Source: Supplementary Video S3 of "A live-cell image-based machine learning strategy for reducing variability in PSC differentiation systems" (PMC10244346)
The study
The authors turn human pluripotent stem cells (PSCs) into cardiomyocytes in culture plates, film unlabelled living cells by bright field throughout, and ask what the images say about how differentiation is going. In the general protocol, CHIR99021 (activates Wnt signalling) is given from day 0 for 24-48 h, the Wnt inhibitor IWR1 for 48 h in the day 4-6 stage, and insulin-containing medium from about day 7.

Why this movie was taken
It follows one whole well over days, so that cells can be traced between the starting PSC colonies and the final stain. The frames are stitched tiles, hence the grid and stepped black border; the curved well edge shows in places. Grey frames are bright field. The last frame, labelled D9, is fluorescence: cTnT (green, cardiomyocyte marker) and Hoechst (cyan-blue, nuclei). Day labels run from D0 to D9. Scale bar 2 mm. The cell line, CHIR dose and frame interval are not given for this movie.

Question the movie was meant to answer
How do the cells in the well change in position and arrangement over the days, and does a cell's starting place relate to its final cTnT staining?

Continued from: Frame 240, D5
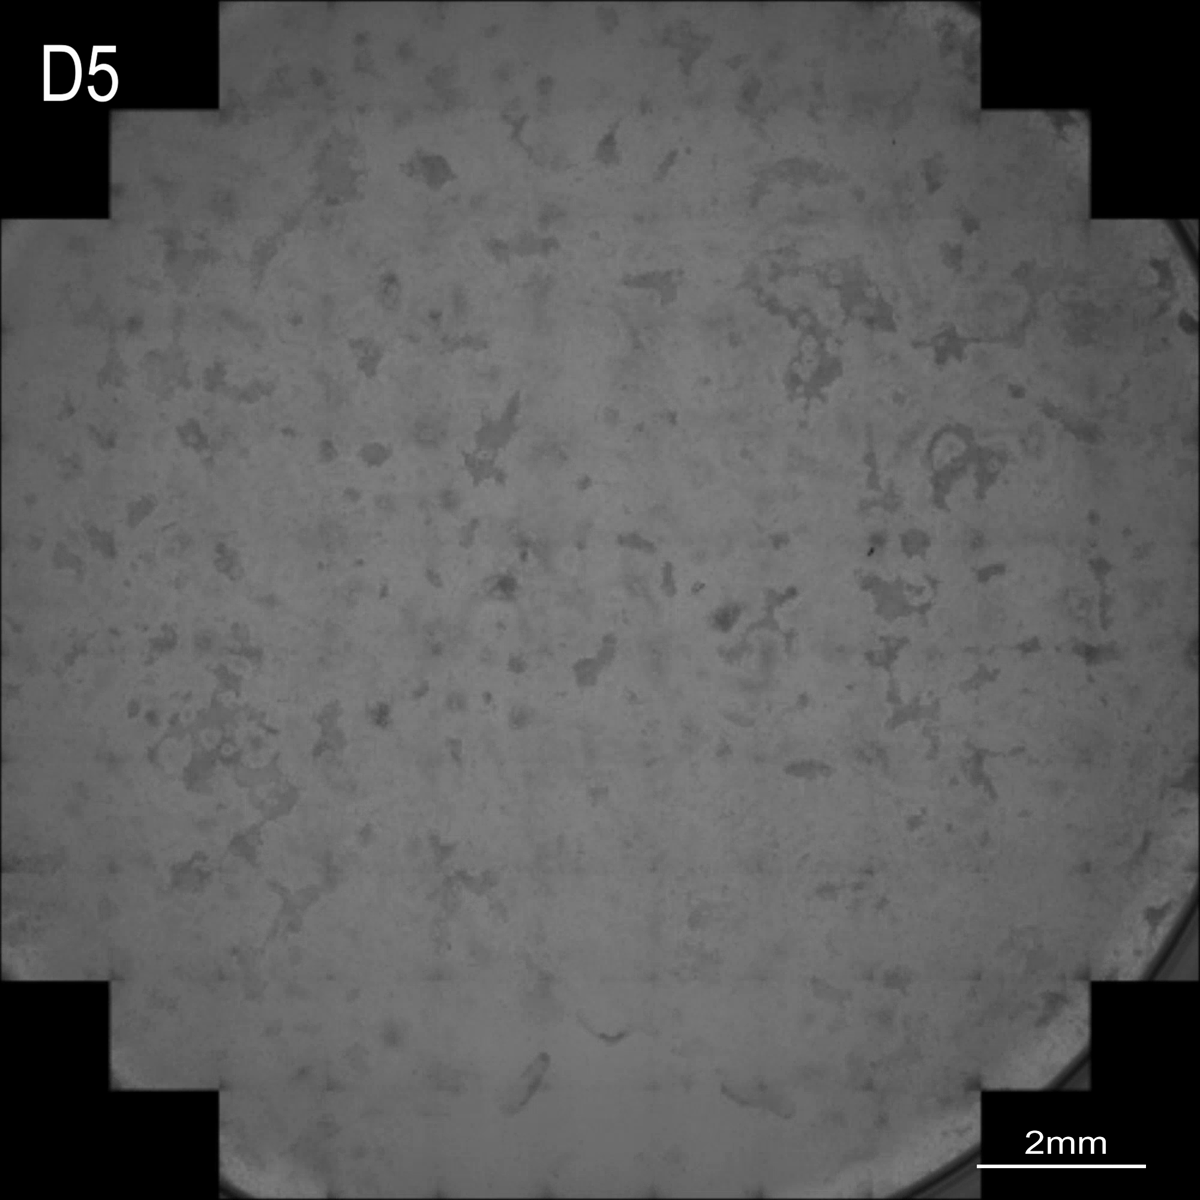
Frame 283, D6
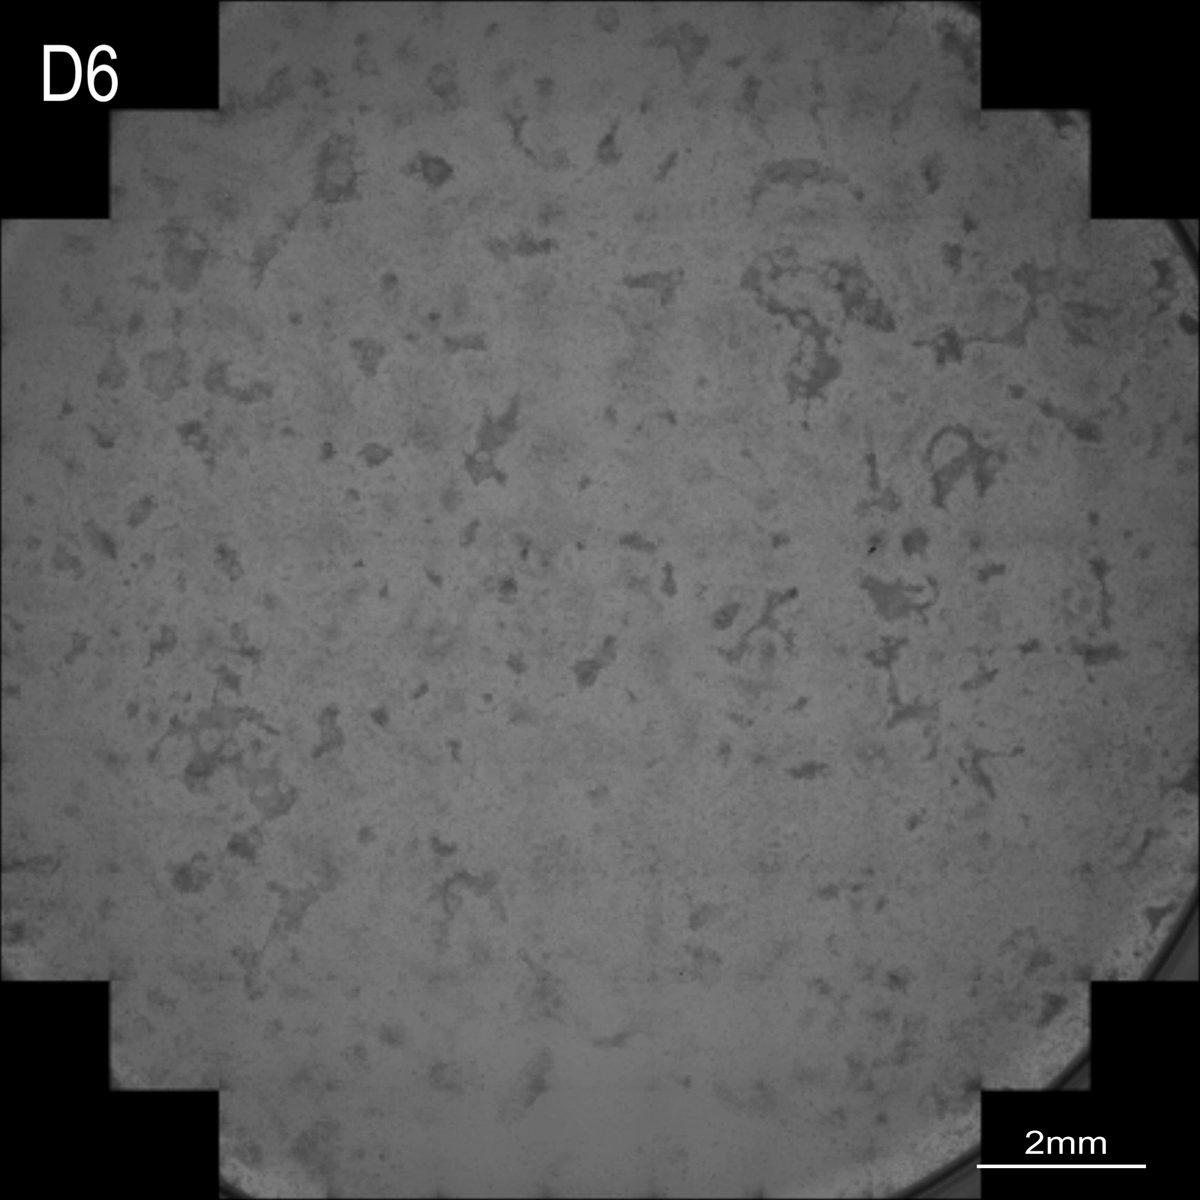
The layer continues remodelling locally while holding its overall arrangement, so neighbourhoods remain traceable into the end of the IWR1 stage. The branched figure right of centre, the tapered patch above centre and the ringed group at upper right all keep their places. Their margins gradually become more angular, and several patches narrow, including the elongated one below the branched figure. This fits tension pulling thick groups taut between anchored corners; surrounding cells slowly spreading over thin areas would look similar, but the patches are still darker than the layer and still lie mostly outside the old gap sites.

The cells between patches become more granular over the interval, probably through packing and layering, perhaps as cardiac progenitors accumulate. Sharper focus could add to this, since contrast rises broadly. At lower left, the small round pale islands give way to broader, irregular pale areas within the patches, so cells there may be loosening or spreading.

The two strips near the lower edge fade to diffuse smudges roughly in place, making freely drifting debris less likely. No cardiac identity is visible yet.

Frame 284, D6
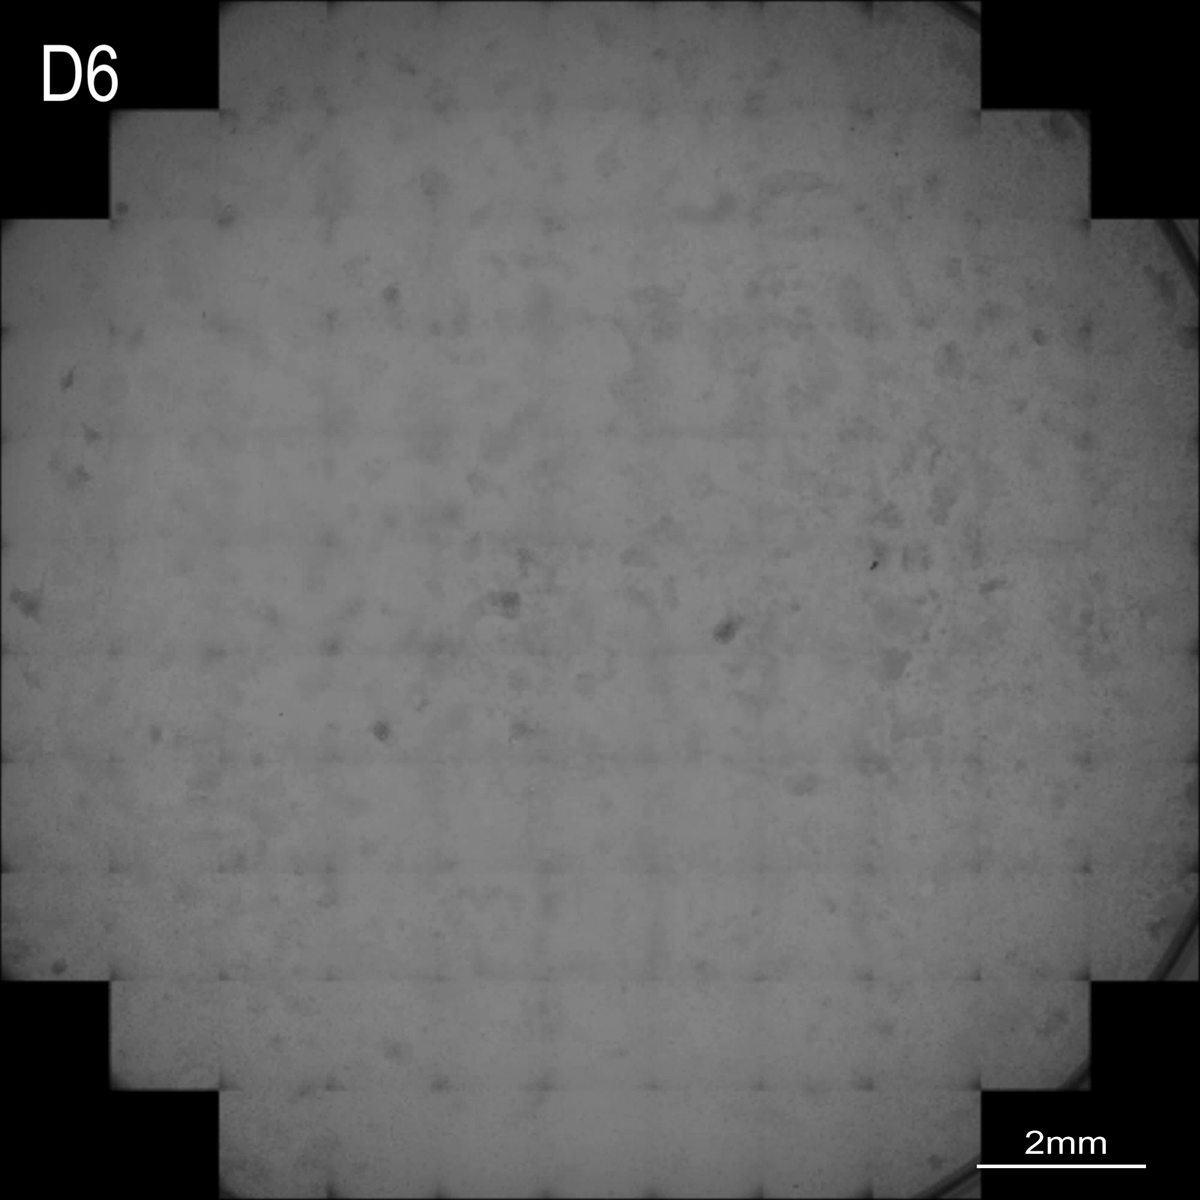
The attached layer stays where it was, while a medium exchange, perhaps the end of IWR1 treatment, changes the conditions around it. The branched figure and ringed patches lose their edges across the whole well, too broadly for ordinary spreading unless there was a long unrecorded pause. Beneath that fading the pattern is kept: faint smudges, compact clumps and the dark speck right of centre all lie about 0.14 mm from their old places in the same direction, as if the plate had been reseated. Once this common shift is allowed for, neighbourhoods can still be followed. Altered focus or medium depth probably explains much of the fading, as the stronger tile shading also suggests.

The few clumps that stay dark are probably thicker cell aggregates or debris. The flat patches nearly vanish, so they were probably only modestly thicker than the layer, or have flattened. The sites of the D1 gaps, paler or equal until now, are for the first time slightly darker than the ground around them, so cells there may be starting to thicken. Cardiac fate is still unreadable.

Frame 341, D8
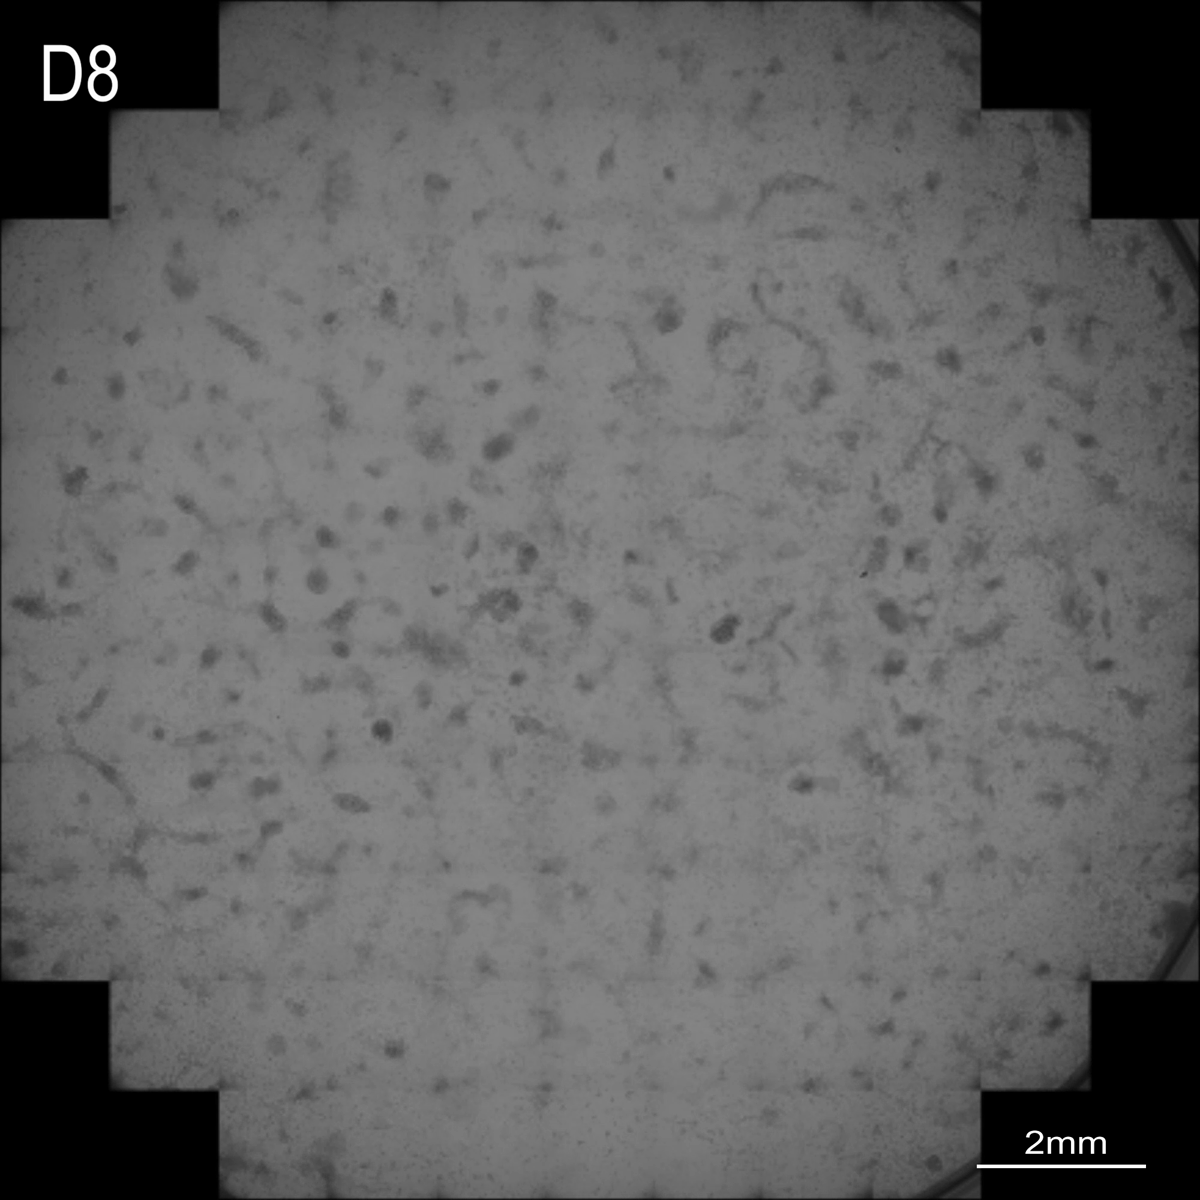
The cells are building thick local structures, and they do so preferentially where the D1 gaps were. Through D7, faint smudges gradually darken and sharpen into compact clumps, many about 0.2-0.3 mm wide, and into short or curved strands, several tracing the outline of an old gap. Dark structure comes to cover about 29% of the former gap sites against 11% of former colony ground, the reverse of D3-D6. Cells that filled the gaps after D2, probably from neighbouring colony margins, are therefore likely to be the ones now packing together. The structures emerge almost where they first appear, so local packing, layering and contraction explain them better than long-distance migration. The small dark speck right of centre drifts while nearby clumps stay put, so it is probably loose debris.

In other cultures, cardiac progenitors at this stage switch on sarcomere genes and gather into ridges and clusters as contractile tension rises. That would fit here, but non-cardiac cells also aggregate, and beating cannot be judged at this frame rate. Recovering focus or changing medium depth may add contrast.

Several old patch sites, such as the upper-right arc, also reappear as dark structure, so not all of it is new. Position is traceable through this interval, but only cTnT can show fate.

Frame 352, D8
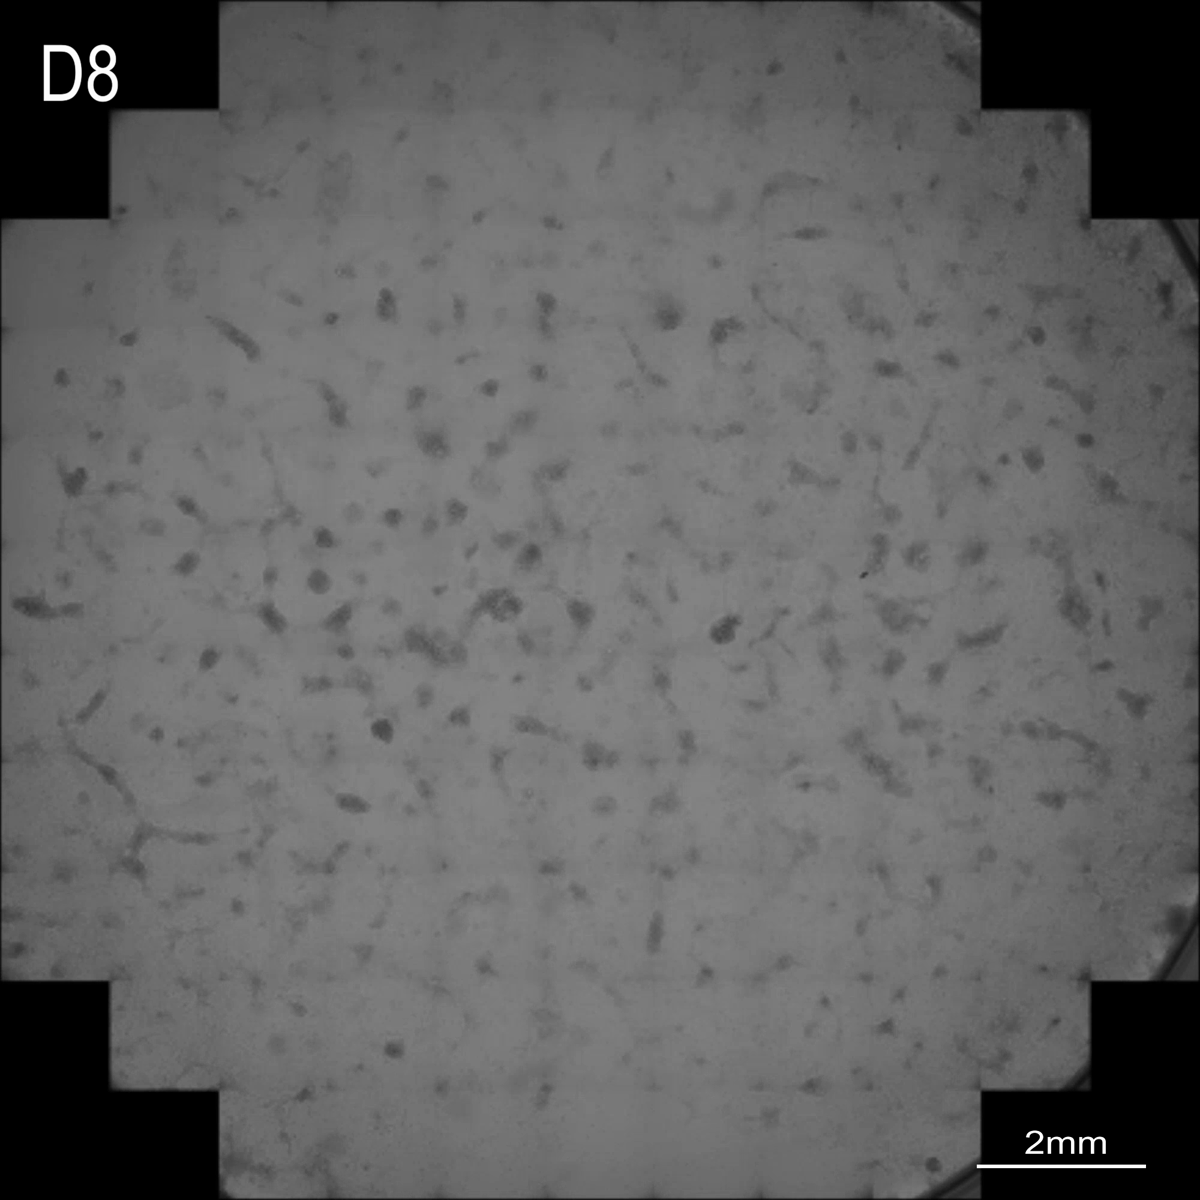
The cells hold their arrangement almost unchanged through most of D8, then lose much loose material in one abrupt step, probably at a medium exchange, perhaps of the insulin-containing medium. The fine granules that peppered the layer, densest toward the right side, largely clear. Several clumps also fade or shrink, including one above centre and another in the lower right.

What stays is probably the attached tissue: the dense clumps just right of centre and at lower left, the lumpy central aggregate and the branched lower-left strand keep their places, several with cleaner edges. Some clumps gathered over D7 were therefore probably dead or loosely held cells, so my account of local packing was partly overstated. Altered focus or medium depth could explain part of the fading.

The persisting strands and clumps could be contracting cardiac tissue or non-cardiac aggregates. Their stable positions let the map carry toward the cTnT stain, at least for attached structures.

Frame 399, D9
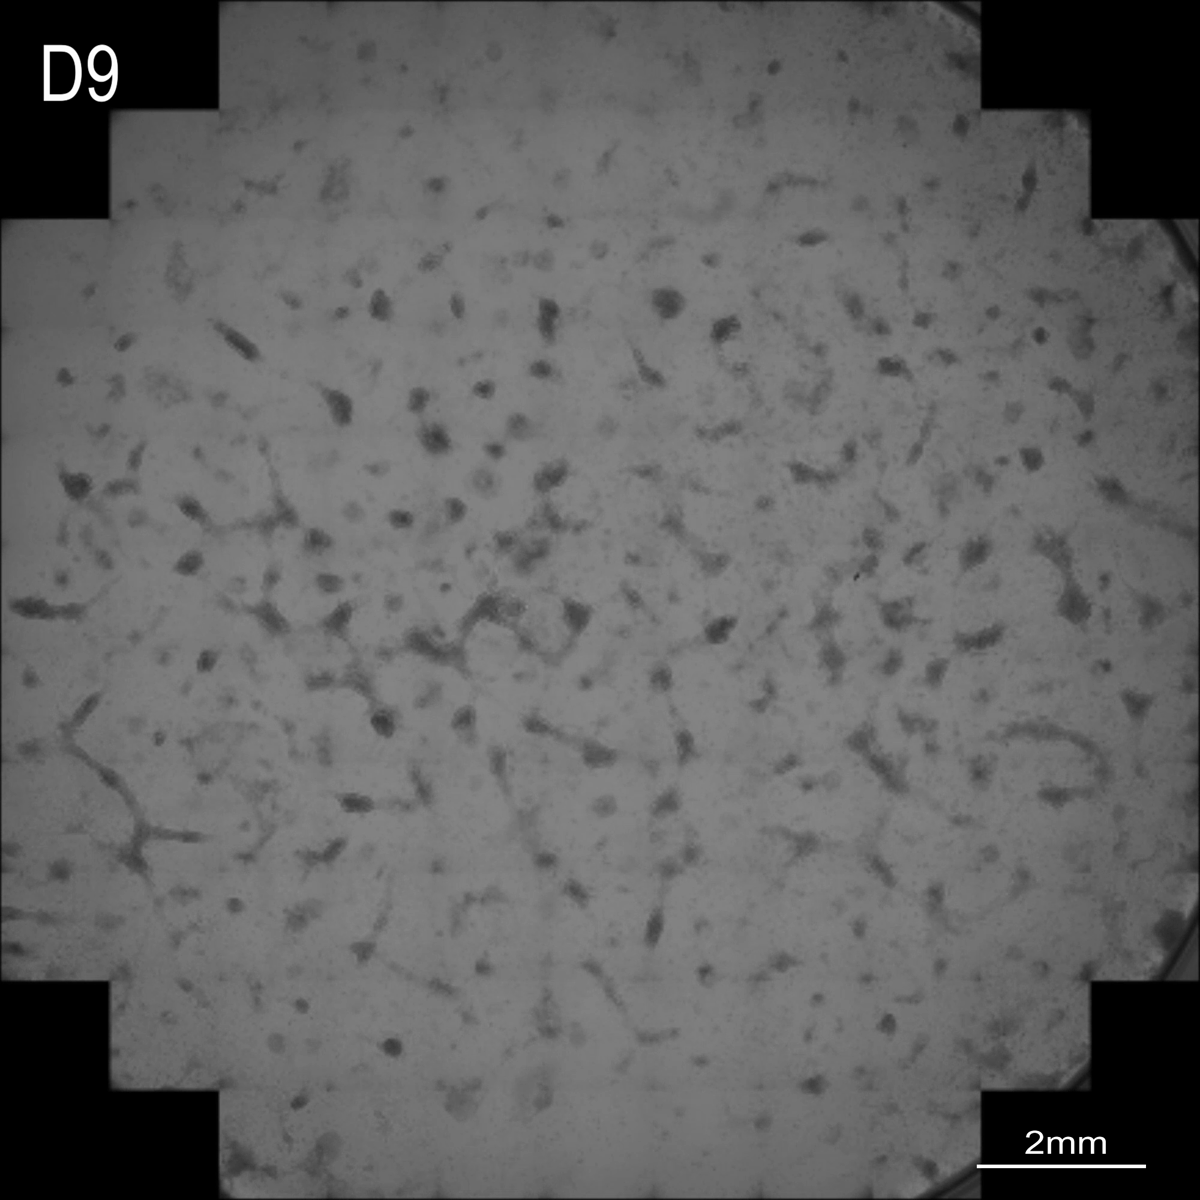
The cells are probably drawing together into a more connected tissue, with thick clumps linked by strands. Over the interval, clumps slowly darken almost in place and faint links between neighbours become clear bands. Left of centre, curved strands join several clumps around rounded paler spaces, while in the right of the well a bowed band fills in. Such concave, taut outlines suggest tension between attachment points, with cells aligning and packing along the lines of pull. Early cardiomyocytes assembling sarcomeres could generate it, as could contractile non-cardiac cells, and beating is not resolved here.

Not every clump grows: a few compact round ones left of centre pale or shrink, perhaps loosening or spreading. Fine granules return across the right side, probably fresh debris. The clump above centre darkens again where it was, so I probably overcalled loss of loose cells at the D8 step; recovering optical contrast may contribute now. Positions barely shift, so this late map should carry well into the cTnT stain, though fate is still unread.

